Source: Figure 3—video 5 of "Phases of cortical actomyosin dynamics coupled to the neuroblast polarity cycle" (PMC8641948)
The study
The authors film whole neuroblasts (asymmetrically dividing neural stem cells) in third-instar Drosophila larval brain explants by rapid spinning disk confocal microscopy, to study cortical actin, myosin II and the Par polarity protein aPKC through division.

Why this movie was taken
It collects the replicates used for a measurement under two actin drugs, Latrunculin A (LatA, depolymerizes F-actin) and Cytochalasin D (CytoD, low dose chosen to inhibit actin dynamics but keep cortical structure), each 50 µM, added to the medium 2 min before filming. Left: GFP-aPKC from its endogenous promoter. Middle: mRuby-LifeAct (F-actin sensor), driven by insc-GAL4 in neuroblasts and their progeny. Right: merge, aPKC green, LifeAct magenta. Each is a maximum intensity projection of the front half of the cell, from about 40 sections 0.5 µm apart, every 10–15 s. Clips are labelled by drug, larva and neuroblast (NB) number; the first is LatA Larva 1 NB 1. The clock (mm:ss, relative to nuclear envelope breakdown) is specific to each clip. No scale bar or marked cell axis is visible in the two frames checked.

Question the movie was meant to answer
How does the distribution of aPKC on the neuroblast cortex behave over time under each drug, and does it differ between them?

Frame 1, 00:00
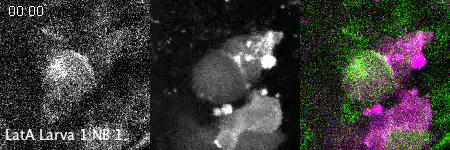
The large round cell is a larval brain neuroblast, a stem cell that divides unequally to renew itself and bud off a smaller daughter. In untreated neuroblasts, aPKC gathers on the apical cortex in prophase, and actomyosin-dependent flows pull scattered patches into a compact cap by metaphase. There aPKC phosphorylates fate determinants such as Miranda and Numb, driving them off the apical membrane so that they end up in the basal daughter. The drugs ask what cortical actin contributes: LatA removes filaments, whereas low-dose CytoD should stop their dynamics but leave the cortical scaffold.

This LatA-treated cell is at nuclear envelope breakdown and is still polarized: aPKC is enriched in a broad, soft-edged patch on one side, with weaker signal over the rest of the visible surface. That side is presumably apical, though no axis is marked. LifeAct is dim and even across the cell, with no distinct cortical rim, as expected if LatA has dispersed the F-actin and left the sensor mostly cytoplasmic. The brighter neighbours, probably progeny, carry intense clumps that may be residual or aggregated actin. The patch was probably established before the actin was lost, so the test is whether aPKC can now stay confined. One noisy projection cannot say whether it is already spreading.

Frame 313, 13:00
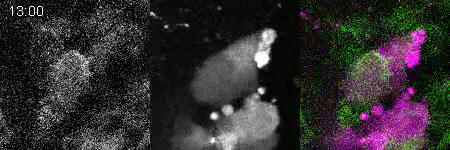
Without actin filaments, the neuroblast loses its apical aPKC patch instead of compacting it into a metaphase cap. The patch is still distinct at 02:00, has largely merged into a diffuse surface signal by 04:15 and no longer stands out by about 06:00. The aPKC rim along the border with the adjoining progeny was already there at 00:00 and stays about as bright until it thins near 13:00, so it is probably a separate stretch of membrane seen edge-on rather than the patch moved there. The free flank and basal membrane gain no clear signal as the patch fades. Thin spreading over a large area and release into the cytoplasm therefore both fit this cell, and the whole field also dims by about a fifth, probably from bleaching.

In the adjoining progeny, most LifeAct clumps dissolve into an even signal by 02:00, suggesting that they were residual F-actin still depolymerizing; a few bright bodies resist. The neuroblast never gains a LifeAct rim or furrow. Untreated neuroblasts filmed in the same study have usually divided and lost their caps by about 10–11 min, so cytokinesis has probably failed, as LatA is known to cause in these cells (PMC5783611).

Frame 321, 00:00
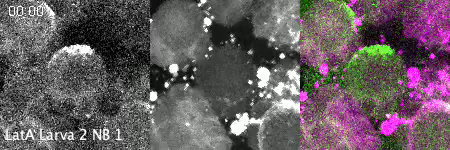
A new cell starts here: a neuroblast from a second LatA-treated larva, at nuclear envelope breakdown, so nothing between this frame and the last is a change in one cell. It is strongly polarized, with aPKC concentrated in a bright cap over one pole, presumably apical, that tapers along the flanks and leaves the opposite side weak. The cap looks sharper than the first cell's patch, through either more complete prophase coalescence or a more side-on view. An adjacent large cell, probably another neuroblast, also has an aPKC crescent.

LifeAct in the filmed neuroblast is dim and even with no cortical rim, suggesting that F-actin is already depleted while the cap remains. Actin loss therefore need not release aPKC at once; its membrane-bound partners probably hold it for a time. Depolymerization looks uneven across the tissue: neighbouring cells keep intense clumps, and one still has a LifeAct-rich edge. Whether this cap spreads, as the first cell's patch did, is the replicate's test.

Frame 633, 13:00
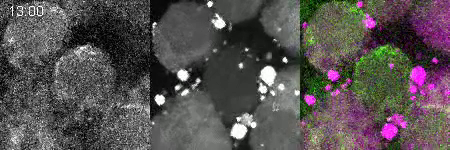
The second LatA-treated neuroblast also loses its compact aPKC cap, and here the path is clearer: membrane aPKC falls at the pole and rises elsewhere. The cap still holds at 02:15, is dimmer and wider by 04:30, and aPKC then outlines much of the cell at 06:30–11:00, with the flank and basal membrane about a fifth brighter than at the start. This favours lateral spreading in this cell; in other LatA-treated neuroblasts, aPKC outside patches spreads basally in the same way (PMC6524966). The signal over the cell interior falls by about a sixth while surrounding tissue does not dim, so some cytoplasmic aPKC may also bind the newly available membrane. A weak apical bias remains at 13:00, so actin-independent binding may retain some; late dimming could be release, mitotic exit or bleaching.

The neighbouring large cell's aPKC crescent likewise becomes a near-complete ring by 04:30–06:30, then fades. LifeAct clumps and the actin-rich edge nearby largely disappear by 04:30, showing that depolymerization was still under way, yet that edge keeps a sharp aPKC line until about 10:30. Compact bright bodies resist. The filmed neuroblast stays round, with no furrow, consistent with failed cytokinesis.

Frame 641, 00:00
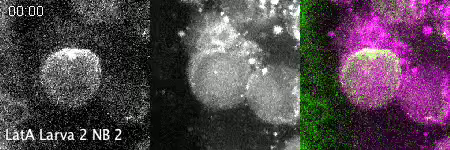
The movie moves to a second neuroblast from the same LatA-treated larva, again at nuclear envelope breakdown, so the differences from the last frame are between cells. This cell also begins polarized: aPKC is concentrated in a cap over one pole, presumably apical, with a bright spot inside it. The cap continues over one shoulder, and weaker aPKC outlines much of the remaining membrane. Confinement may therefore be loosening already, or the cap may never have fully coalesced; one frame cannot separate these.

LifeAct fills the cell fairly evenly, as expected for largely depolymerized F-actin, but a slightly brighter band follows part of the edge on the apical side. That could be residual cortical actin or signal from the LifeAct-rich cells lying against that pole, probably progeny. If some filaments do remain, the cap could hold for a few minutes before spreading, as in the previous cell. The drug's action again looks incomplete across the tissue, with bright clumps persisting in neighbours.

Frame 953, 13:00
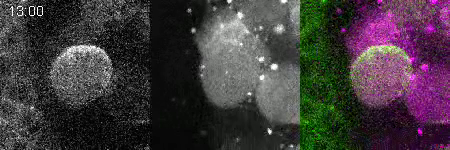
The third LatA-treated neuroblast widens its aPKC cap rather than losing it, and spreads it less completely than the previous cell. The bright spot is smaller and less intense at 02:15 and has blended into a broader, more even arc by 04:15. By 06:45–08:45 the arc has grown from about a quarter of the cell outline to over 40%, reaching well down both flanks, and then changes little. The pole itself does not dim until after 11:00, and the basal membrane never gains aPKC. Meanwhile the interior signal drops by about a quarter although nearby tissue does not dim, so part of the flank gain may be aPKC recruited from the cytoplasm, not only aPKC drained from the cap. No compaction appears, as expected if actomyosin flow is absent. The lasting bias suggests that slow diffusion, actin-independent binding to membrane partners, or a few surviving filaments limits the spread; these frames cannot separate them.

The slightly brighter LifeAct band at the apical edge is hard to distinguish by 04:15, and clumps in the adjoining cells soften, so actin was probably still depolymerizing early on. The neuroblast becomes rounder but never furrows, again consistent with failed cytokinesis.

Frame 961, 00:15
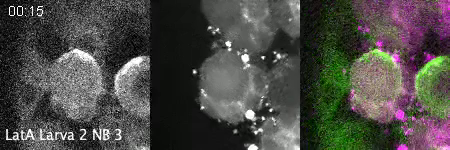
A third neuroblast from this LatA-treated larva starts here, just after nuclear envelope breakdown, so the contrast with the last frame is between cells. It too begins polarized: aPKC forms a thin cap at one slightly peaked pole, presumably apical, that runs farther down one shoulder than the other. The cap is narrow and only modestly brighter than the signal filling the cell, so less aPKC may be on the cortex at the outset. The even interior fits a nucleus that has just opened.

The adjacent large cell, probably another neuroblast, has a stronger aPKC crescent around a darker interior. That could be an intact nucleus excluding aPKC, which would place it earlier, in prophase, and make it a useful second test of actin loss.

LifeAct shows no continuous cortical rim in the filmed cell. Bright clumps stud its borders, and patchier signal at the end opposite the cap is probably attached progeny, so some F-actin may remain there.

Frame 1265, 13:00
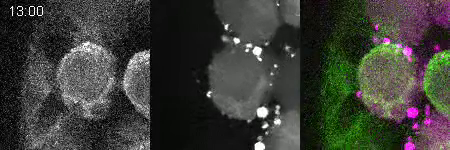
The fourth LatA-treated neuroblast also fails to keep aPKC at one pole: aPKC spreads along the membrane rather than compacting. The cap still holds at 02:15, broadens by 04:30 and reaches well down the flanks by 06:30. By 08:15 aPKC outlines nearly the whole cell, including the border with the basal progeny, and by 13:00 this outline has faded somewhat, keeping a slight apical bias. The pole dims little until after 10:00, while the cell interior loses about a fifth of its signal by 06:30, more than the surrounding tissue. Aside from spreading from the cap, aPKC may therefore reach the basal membrane from the cytoplasm. The basal bulge was there at the start, so it is not a new daughter.

The neighbouring neuroblast's dark interior has filled with aPKC signal by 02:15, supporting the idea that it was in prophase and that its nuclear envelope then opened. Its stronger crescent holds through 04:30, then thins and extends basally, so a well-loaded cap also disperses without filaments.

The neuroblast's peaked pole rounds up by about 02:30, through ordinary mitotic rounding, loss of cortical support, or both. LifeAct in the nearby progeny becomes smoother by 04:30, while compact bodies between cells resist. No furrow forms.

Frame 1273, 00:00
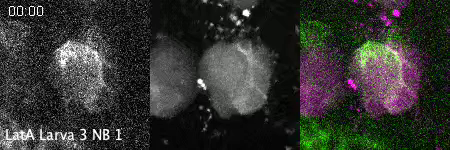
A neuroblast from a third LatA-treated larva starts here at nuclear envelope breakdown, so the differences from the last frame are between animals and cells. This cell is also polarized: aPKC covers one pole, presumably apical, but as a patchy, uneven cap with brighter clusters at its shoulders. That could be incomplete prophase coalescence, since clusters are normally gathered by actomyosin flow, or the start of dispersal; noise and a tilted view could add to the patchiness.

A thinner line of aPKC runs from the cap down the flank touching the adjoining smaller cells, probably progeny. LifeAct marks much of this same contact, and another line separates two of those cells, whereas the neuroblast's free edge has no distinct rim. Some F-actin may therefore survive at cell contacts, although overlapping cells in the projection could brighten them. If residual actin helps retain aPKC, that flank should lose it later than the free side.

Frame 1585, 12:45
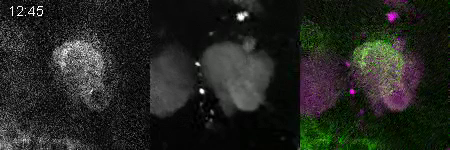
The fifth LatA-treated neuroblast also fails to compact its aPKC cap, but loses its polarity only partly. The cap dims and broadens by 02:00–04:30 into a diffuse signal over the apical half, while a cluster on the free shoulder stays put. It breaks into two or three spots by about 04:30 and is still plainly brighter than its surroundings at 12:45, fading little more than the whole field does. Clustered aPKC is therefore held more firmly than diffuse aPKC. In other LatA-treated neuroblasts, aPKC patches likewise stop moving and do not spread (PMC6524966), and those on folded membrane domains outlast the diffuse pool (PMC8174105). Without flow, the cluster is not drawn to the pole. From about 10:00 the apical surface looks grainier and slightly brighter again.

The LifeAct line along the progeny contact fades by 04:30–06:30, so it probably was residual F-actin. Yet the aPKC line there also loses distinctness by 04:30, before the free-shoulder cluster, so my prediction that this flank would retain aPKC longest is not supported.

aPKC outlines a small basal progeny cell from the start and more clearly from about 04:30, so it is not a new daughter. A small rounded LifeAct-filled protrusion appears beside the apical shoulder by 02:00, possibly a bleb from a weakened cortex. The neuroblast shows no furrow.

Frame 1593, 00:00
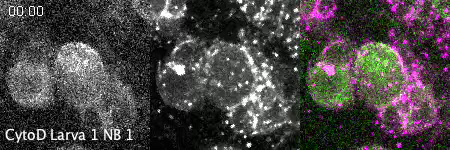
The movie now switches drug: a neuroblast from a CytoD-treated larva appears at nuclear envelope breakdown, so this contrast is between treatments and cells. It still has cortical F-actin, unlike the LatA cells: LifeAct traces a thin, uneven rim, strongest along the apical shoulder and the flank facing the progeny, with puncta scattered over the surface. CytoD caps filament barbed ends and blocks their growth, and in other cells it gathers actin into foci, so the puncta probably reflect disturbed dynamics within a remaining scaffold. Dense foci in the basal progeny and a large clump in the neighbouring neuroblast fit this, though the frame cannot show whether the actin is static.

aPKC is already polarized, with a broad apical cap that is brightest along its edge and weaker signal through the rest of the cell. If the scaffold alone restrains aPKC, this cap should stay put without compacting; if ongoing actin dynamics are needed, it should spread as under LatA.

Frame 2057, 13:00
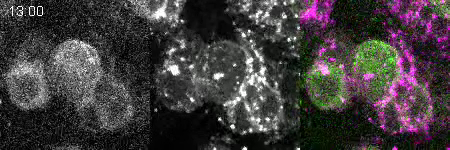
With the cortical actin scaffold still present, the CytoD-treated neuroblast keeps its aPKC cap in place, unlike the LatA cells whose caps were broadening by about 04:30. aPKC covers roughly the apical third throughout 02:00–13:00, with a fairly clear lower boundary at 06:30–08:40. The cap never draws into a tighter one, and two bright aPKC spots within it stay almost stationary for about 8 min, as expected if cortical flow has stopped. This cell therefore favours the scaffold restraining aPKC while compaction needs ongoing actin dynamics. After about 12:00 the cap dims slightly, but the flanks and basal membrane gain nothing, so there is no sign of basal spreading. An untreated neuroblast filmed in the same study had divided and dispersed its cap by about 10:40, so cap dispersal is also delayed or blocked here.

LifeAct keeps a thin rim on the neuroblast, but its puncta shift and brighter clumps appear on the surface from about 10:00. The actin is therefore not wholly static, and the foci may be merging. No furrow forms, consistent with blocked contractile-ring assembly. The neighbouring neuroblast has a dark interior surrounded by aPKC from the first frame onward, probably an intact interphase nucleus.

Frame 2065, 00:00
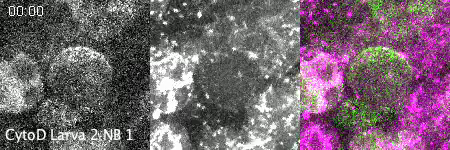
A neuroblast from a second CytoD-treated larva starts here at nuclear envelope breakdown, so differences from the last frame are between animals and cells. This cell is also polarized: aPKC forms a thin arc over one pole, presumably apical, running farther down one shoulder, with weak, even signal through the rest of the cell. The arc is uneven along its length, which could be incomplete prophase coalescence or noise.

LifeAct gives less support for a preserved scaffold than in the first CytoD cell. The neuroblast is dim and fairly even, with a few puncta on its surface and edges but no clear continuous rim, while surrounding cells, probably progeny among them, carry dense clumps typical of CytoD. A thin cortical network could be lost against such bright neighbours, or CytoD may have disrupted it more here. If enough scaffold remains, this cap should hold its width; early spreading, as under LatA, would suggest that it does not.

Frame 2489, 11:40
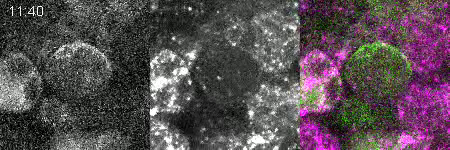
The second CytoD-treated neuroblast also keeps aPKC on its apical side without compacting it. The cap covers the apical pole and shoulders at 02:00–03:50, becomes smoother and a little clearer by 05:50–09:40, and leaves the basal pole weak throughout. It does not flow toward the pole, and it does not spread around the membrane early, as the LatA caps did. The clearer signal could mean that aPKC patches even out locally or that more aPKC binds there. By 11:40 the cap is dimmer and rougher but still apically biased, so release, mitotic exit or bleaching may be starting.

LifeAct never shows a clear rim in this neuroblast, only a few puncta. Retention therefore probably depends on a cortical network too sparse to see here, though this cell cannot prove that scaffold exists. Neighbouring actin clumps dim and rearrange slowly but persist, unlike most under LatA. The neuroblast forms no furrow, consistent with blocked cytokinesis.

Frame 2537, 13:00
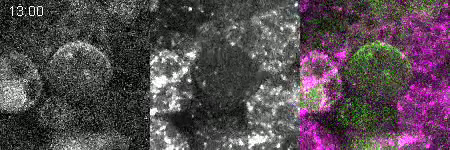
The neuroblast's aPKC distribution does not change clearly over these 80 seconds. The apical arc and shoulders remain enriched at 13:00, and the basal membrane stays weak. The cap nevertheless remains about a fifth dimmer than at its clearest, near 08:30, while the surrounding tissue has dimmed only about half as much. This supports slow release from the membrane, or late mitotic change, on top of bleaching. Whatever leaves the cap is not spreading basally: at this clock time the second and fourth LatA cells had aPKC around much of the membrane. This cell therefore shows lasting apical restriction without compaction under CytoD, though not full retention.

A faint aPKC spot away from the cap, present since the start of this clip, persists. It could be a small membrane cluster or an internal structure, which the projection cannot separate.

LifeAct still shows no clear rim in this neuroblast, so the scaffold thought to hold aPKC remains inferred. Clumps in neighbouring cells shift only slightly, consistent with slowed actin turnover, and no furrow appears.

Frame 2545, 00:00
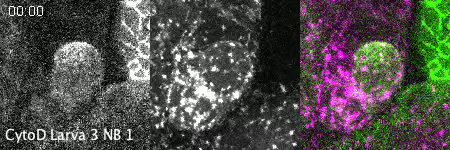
A neuroblast from a third CytoD-treated larva starts here at nuclear envelope breakdown, so differences from the last frame are between animals and cells. It is already polarized: aPKC covers one pole, presumably apical, as a broad cap that continues over both shoulders and fades toward the basal side.

The neuroblast retains more visible cortical F-actin than the previous one. LifeAct traces a thin, beaded outline, with bright puncta along the edge and across the front surface, while the adjoining smaller cells, probably progeny, hold dense foci. This fits CytoD gathering filaments into foci within a remaining network, and makes the cell a better test of the scaffold idea: the cap should keep its width without compacting.

Nearby, small packed cells carry strong aPKC at their borders but almost no LifeAct. They are probably optic lobe neuroepithelium, where endogenous aPKC is expressed but insc-GAL4 is not, so their missing LifeAct does not mean missing actin.

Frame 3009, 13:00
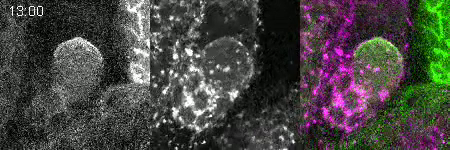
The third CytoD-treated neuroblast also keeps aPKC apical for the full 13 minutes, meeting the scaffold prediction. The cap still spans the pole and both shoulders, with no spread around the basal membrane like that in the LatA cells. Its signal changes from a grainy patch to a smoother, thin arc, clearest at 08:50–11:00, but its extent does not narrow. This probably reflects local evening-out or a slight turn of the cell, rather than flow-driven compaction. Untreated neuroblasts have usually dispersed their caps by this time, so this cap has probably also missed its normal disassembly.

LifeAct keeps a thin apical rim beneath this cap, so retention here coincides with visible cortical F-actin. Surface puncta stay about equally numerous, with only a few lost late, but they change position, and several line up across the cell's middle by 11:50–13:00. Foci are therefore moved or rebuilt slowly, and CytoD has not frozen the actin completely. Clumps in the progeny thin and gather around a darker cell centre.

The apical pole becomes slightly peaked by 11:00, perhaps through uneven cortical tension or a pull from a neighbour. No clear furrow forms, again consistent with failed cytokinesis.

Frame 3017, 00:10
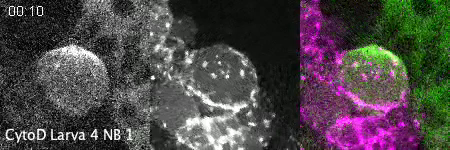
A neuroblast from a fourth CytoD-treated larva starts here, just after nuclear envelope breakdown, so differences from the last frame are between animals and cells. It is already polarized: aPKC is brightest at one pole, presumably apical, and tapers over the shoulders, farther down one than the other, while the basal membrane stays near the level of the even cell interior.

The neuroblast's outline carries plenty of F-actin, but unequally. LifeAct forms a thick, nearly continuous band along the basal side facing the progeny, a thin beaded rim up one flank, and scattered puncta on the front surface, whereas the apical edge is faint. The band may be the neuroblast's own cortex, the cortex of a flattened daughter, or both, since both express the sensor. The densest actin therefore lies opposite the aPKC cap. If this cap also keeps its width, a sparse apical network would probably be enough to retain it.

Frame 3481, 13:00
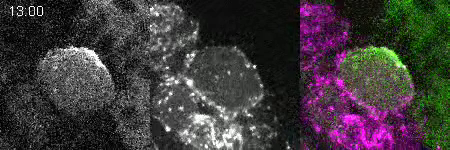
The fourth CytoD-treated neuroblast also keeps its aPKC cap apical without compacting it, even though its cortical actin thins. The cap becomes clearer and more even over the pole and the free shoulder by 04:20–08:40, and at 13:00 it still covers that region, with no ring of aPKC around the basal membrane as under LatA. The basal membrane in fact loses signal, so the polarity contrast increases even without flow.

The thick basal LifeAct band holds through 04:20, thins from 06:30 and is a broken, beaded line by 10:50–13:00. Front-surface puncta fall from a cluster at 02:10 to a few weak ones. The band loses over a third of its signal while the diffuse LifeAct in the cell falls by only a fifth, so filaments are probably breaking up or regrouping rather than the sensor only bleaching. The cap outlasts the dense basal actin, while LifeAct leaves only a faint, beaded apical edge. That fits a sparse apical network being enough, though actin-independent binding could contribute.

The apical pole is slightly peaked at the start and rounds up by about 04:20; the cell becomes slightly angular again by 10:50, perhaps from uneven cortical tension, and never furrows.

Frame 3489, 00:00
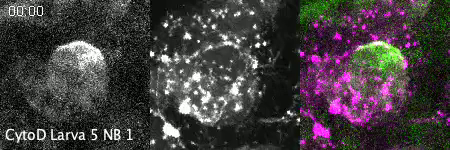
A neuroblast from a fifth CytoD-treated larva starts here at nuclear envelope breakdown, so differences from the last frame are between animals and cells. It is clearly polarized: aPKC forms a bright arc over one pole, presumably apical, and a broader patch on the front surface of one shoulder, while the basal half stays weak. The lopsided patch suggests that prophase coalescence was unfinished when the drug acted, though a tilted axis would look similar.

LifeAct traces a thin apical rim that overlaps the aPKC arc, so this cap starts with visible cortical F-actin beneath it, as in the third CytoD cell. Coarse foci crowd the basal half, where LifeAct also outlines a small cell, probably progeny pressed against the neuroblast; the projection cannot assign each focus to one cell. If the scaffold retains aPKC but stalled actin dynamics prevent flow, the shoulder patch should neither spread basally nor move to the pole.

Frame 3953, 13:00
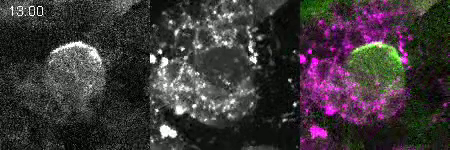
The fifth CytoD-treated neuroblast also keeps aPKC apical, but my prediction for the shoulder patch holds only in part. The patch does not spread basally, yet it does not persist either: still distinct at 02:10, it fades from the front surface over 04:10–06:20, leaving a smooth arc over the pole and both shoulders that changes little through 13:00. The patch may have evened out by local diffusion, merged into the arc, detached, or turned out of view. The arc does not visibly narrow, so there is no sign of sustained flow-driven compaction.

LifeAct keeps a thin apical rim through 10:50, fainter at 13:00, so retention again overlaps remaining cortical F-actin. Coarse basal foci break into finer puncta by 04:10–06:20, probably through slow filament loss and regrouping. By 10:50, few foci overlie the neuroblast's apical half, exposing a clearer border with the LifeAct-rich basal region. That is probably contact with progeny; no furrow is seen closing there.

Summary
Neuroblasts build an apical aPKC cap that, in untreated cells, actomyosin-dependent flow gathers and compacts by metaphase. All ten filmed cells were already polarized near nuclear envelope breakdown (00:00–00:15), so the movie tests maintenance and compaction rather than initial recruitment.

In the five LatA cells, LifeAct was mostly diffuse, with little or no cortical rim, and residual structures dissolved early. Caps mostly held at about 02:00 and had broadened or dimmed by about 04:30. In the second to fourth cells aPKC then rose on the flanks, and in the second and fourth it outlined nearly the whole membrane by about 08:30. The interior signal fell in these three, so aPKC may have come from the cytoplasm as well as the cap. In the first and fifth, the patch or cap faded with no measurable basal gain.

In the five CytoD cells, LifeAct kept rims or puncta, though one showed no clear rim. Their caps stayed apical to 13 min, often smoothing without narrowing. Foci thinned, moved or regrouped, so actin was not wholly static. No filmed cell visibly furrowed, consistent with blocked cytokinesis. Membrane-bound aPKC probably diffuses unless cortical actin restrains it, while compaction probably needs actin dynamics.

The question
Yes, the distributions differ. Under LatA, aPKC starts apical but broadens and extends basally, most clearly in the second and fourth cells; the third widens from about a quarter to over 40% of the outline but spares the basal pole, and the fifth keeps an apical cluster. Under CytoD all five stay apical without compacting or spreading basally, although the second dims late. CytoD caps kept arcs of roughly 90–150°, whereas an untreated neuroblast from the same study held a cap of about 60° and lost it by about 10:40. The movie answers this clearly in direction, but only partly in mechanism. The three measurable LatA spreads come from one larva; noise, bleaching, cell tilt and front-half projections limit measurement; no untreated cell is shown here, and the second CytoD cell has no visible scaffold.

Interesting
1. An aPKC cluster on the fifth LatA cell's shoulder outlasted the surrounding cap and was still distinct at 12:45. Other work likewise finds that patches stay put in LatA while diffuse aPKC spreads (PMC6524966), and that patches on membrane domains persist (PMC8174105). Confidence is moderate, because this is one cell and residual filaments are possible. Imaging a membrane marker with aPKC and photobleaching clusters, with and without Par-3 (Bazooka) oligomerization, would test it.

2. Under CytoD, grainy or patchy aPKC became a smooth arc without narrowing, notably in the third and fifth cells. Local mixing may continue within a boundary that blocks longer-range movement. Confidence is moderate; turning or focus could contribute, and two spots in the first cell barely moved for about 8 min. Photoconverting part of the cap and following its spread within and beyond the cap would test this.

3. CytoD caps persisted at 13:00, after untreated neuroblasts have usually divided and dispersed theirs. Cap disassembly may also need actin dynamics, or the cells may have stalled in mitosis. Confidence in the delay is moderate, and in its cause low, since no chromosome or spindle marker is shown. Filming a histone or spindle marker under each drug, then washing the drug out, would test it.

